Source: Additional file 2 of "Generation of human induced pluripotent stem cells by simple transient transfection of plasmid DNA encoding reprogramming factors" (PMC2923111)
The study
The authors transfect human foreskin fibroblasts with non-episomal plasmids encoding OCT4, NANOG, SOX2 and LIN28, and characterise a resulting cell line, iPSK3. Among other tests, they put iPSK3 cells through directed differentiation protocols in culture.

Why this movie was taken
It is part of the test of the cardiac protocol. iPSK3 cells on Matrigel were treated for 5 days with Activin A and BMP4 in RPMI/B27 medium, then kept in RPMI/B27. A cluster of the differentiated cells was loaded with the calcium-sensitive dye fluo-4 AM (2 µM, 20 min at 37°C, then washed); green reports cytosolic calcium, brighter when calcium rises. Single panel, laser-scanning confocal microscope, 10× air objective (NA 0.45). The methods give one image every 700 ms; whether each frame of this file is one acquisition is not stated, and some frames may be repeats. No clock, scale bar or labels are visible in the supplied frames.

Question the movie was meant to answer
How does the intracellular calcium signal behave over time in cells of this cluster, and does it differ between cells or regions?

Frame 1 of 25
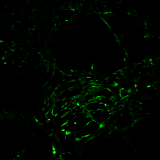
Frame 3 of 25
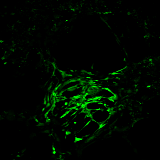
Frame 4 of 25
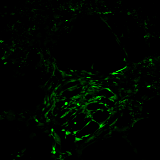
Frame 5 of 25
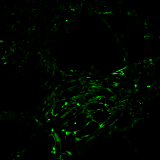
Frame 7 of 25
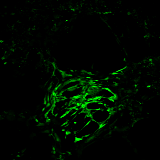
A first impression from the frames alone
At least six calcium rhythms coexist around and inside a synchronous core. Seen: the core rises at frames 3, 7, 11, 15 and 19, every four frames. Right-flank cells rise at 5, 10, 15 and 20, the left hook at 5, 11 and 17, the compact mid-core cell at 3, 9, 14 and 20, the right hook at 8 and 16, and the long strand at 8 and 19. My notes, not these sheets, cover frames 21-25. Known: gap junctions tend to synchronise cardiomyocytes, and several non-cardiac cell types oscillate on their own. Inference: the protocol left several oscillating cell types, or uncoupled immature myocytes, interleaved with one coupled network. A simple beating or non-beating score would miss this.

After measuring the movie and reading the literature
Heart-like cluster contains cells ignoring its main beat
In one cluster of heart-like cells made from human stem cells, most of the active area pulses calcium together every 2.8 seconds, but 22 small patches around and inside it fire on timings that do not follow that beat; the clip is too short to say how many steady rhythms there are or what kinds of cells these are.

What could not be tested comes first: no measurement here shows that gap junctions are missing, or what cell types are present, and the only other movie is bright-field. The clip is 17.5 s long.

Within it, the first reader's timings are real. The 25 frames are distinct, steady and hardly bleached. A core flashes at frames 3, 7, 11, 15, 19 and 23. Grouping pixels by their raw signal gave 33 groups: 7 follow that four-frame beat and hold about two thirds of the active pixels, 4 are intermediate, and 22 do not follow it. The right flank rises at 5, 10, 15, 20; the compact mid-core cell at 3, 9, 14, 20; the left hook near 6, 11, 17, 23; the right hook at 8, 16, 25; the strand at 8 and 20. Some groups are parts of one cell. Only three steady periods are established, 4.0, 5.2 and about 5.7 frames, because the other cells fired two or three times. So 'out of step with the core' stands and 'at least six rhythms' does not.

Outsider onsets fall evenly over the core cycle (p = 0.53), a test that would usually detect 30% locking but often miss 20%. Most outsider events last several frames, so slow imaging did not invent them. The core is different: its flash fills about one frame, and a faster beat cannot be excluded if the scan took half the frame time or less. Two small patches that run opposite to the core look like contraction movement.

The best reading is a coupled network with uncoupled cells at its edge and, in projection, inside it. Immature myocytes and other cell types fit equally well.

The paper does report slow and fast cells, as ventricular-like and atrial-like. Neither of its two circled 'ventricular-like' cells follows the core, and coupled subtypes should share a rate. Its Figure 5C also disagrees with the movie: circle 3 gives the curve labelled Cell 4 and circle 4 that labelled Cell 3 (r = 1.00 each; 0.10 for the printed pairing), which survives simulated reading error. Circle 2 is irregular though Cell 2 is plotted as regular, and Cell 1's step at frame 14 is absent at circle 1. A labelling mix-up is the likely cause, by inference.

Partial synchrony in iPS-cardiomyocyte clusters is known: PMC4710702 mapped at most 34 of 49 areas in synchrony. What remains new is modest: the placement and timing of outsiders in this cluster, and a caution about the chamber-type reading drawn from two cells.

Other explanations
1) All cells share one frequency and undersampling makes the differences: 0.04. Against: most outsider events last 3-6 frames and decay monotonically. For, in part: the CORE is undersampled. In simulation a 0.56 s beat reproduces the core profile to within 0.11 if the scan takes 0.35 s or less of each 0.7 s, and fails only for a full 0.7 s scan; a true 2.8 s beat fits to 0.04. Scan time is not stated. My earlier row-evenness check compared each beat with other beats of the same rows and cannot exclude this alias. A fast core would still leave the outsiders out of step.
2) Atrial-like versus ventricular-like myocytes coupled in one beating network (authors): 0.06. For: slower decays exist. Against: coupled subtypes should share a rate (established knowledge); neither of the 2 circled 'ventricular-like' cells follows the core (r -0.09 and -0.33).
3) N:M conduction block from the core: 0.08. Against: steady periods of 5.2 and 5.7 frames; flat phases. Not excluded for irregular or mixed groups such as (115,77), R2 0.53.
4) Contraction/motion or focus: 0.03 for the whole pattern. It does matter locally: two small groups (11 and 6 px, at (90,106) and (102,98)) run opposite to the core, r -0.87, as fibre displacement would give. They are counted as core-following, not as rhythms; a few small low-amplitude groups could have the same cause.

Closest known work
Nearest: PMC4710702 (opened, two long passages and keyword hits): fluo-4 maps of regional Ca2+ synchronisation in iPS-cardiomyocyte clusters; at most 34 of 49 areas (69.4%) synchronised, with inter-spike interval and temporal disorder measured per area. Same: partial synchrony and disordered intervals within a cluster. Left as new here: individual outsiders located in and around one core, with their timings compared with it, in a plasmid-derived line.
PMC4361473 (opened, keyword passages): Ca2+ synchrony index in ES-cardiomyocyte cultures about 50% myocyte.
PMC8178324 (opened, passages): isolated cardiomyocytes have scattered intrinsic intervals (mouse 0.12-5.3 s), clusters one.
PMC2946283 (opened, passages): iPS beating clusters, one transient per contraction; no outsiders in passages read.
PMC7646077 (opened, passages): non-contracting human cardiac stem cells oscillate at 0.75 falling to 0.31 peaks per min, far slower than the 3.6-8.4 s here, so they do not match.
PMC2923111 (source, read).

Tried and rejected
Duplicate frames, drift, bleaching: not found. 'Six rhythms': narrowed to three steady periods. My first phase count (65 onsets, 15 groups) is withdrawn: groups were chosen after core removal and included one core follower (22) and mixed groups (3, 14, 19); a check replaces it with the same outcome. My claim that a fast core alias is disfavoured by even rows is withdrawn. Local pacemaker at frame 14: set aside, as the step begins near row 98, which scan timing could also give. Joint firing of (57,140) and (74,131) at 4 and 15: fails at 24. Last search for asynchronous subpopulations beside synchronous cardiomyocytes gave nothing closer.

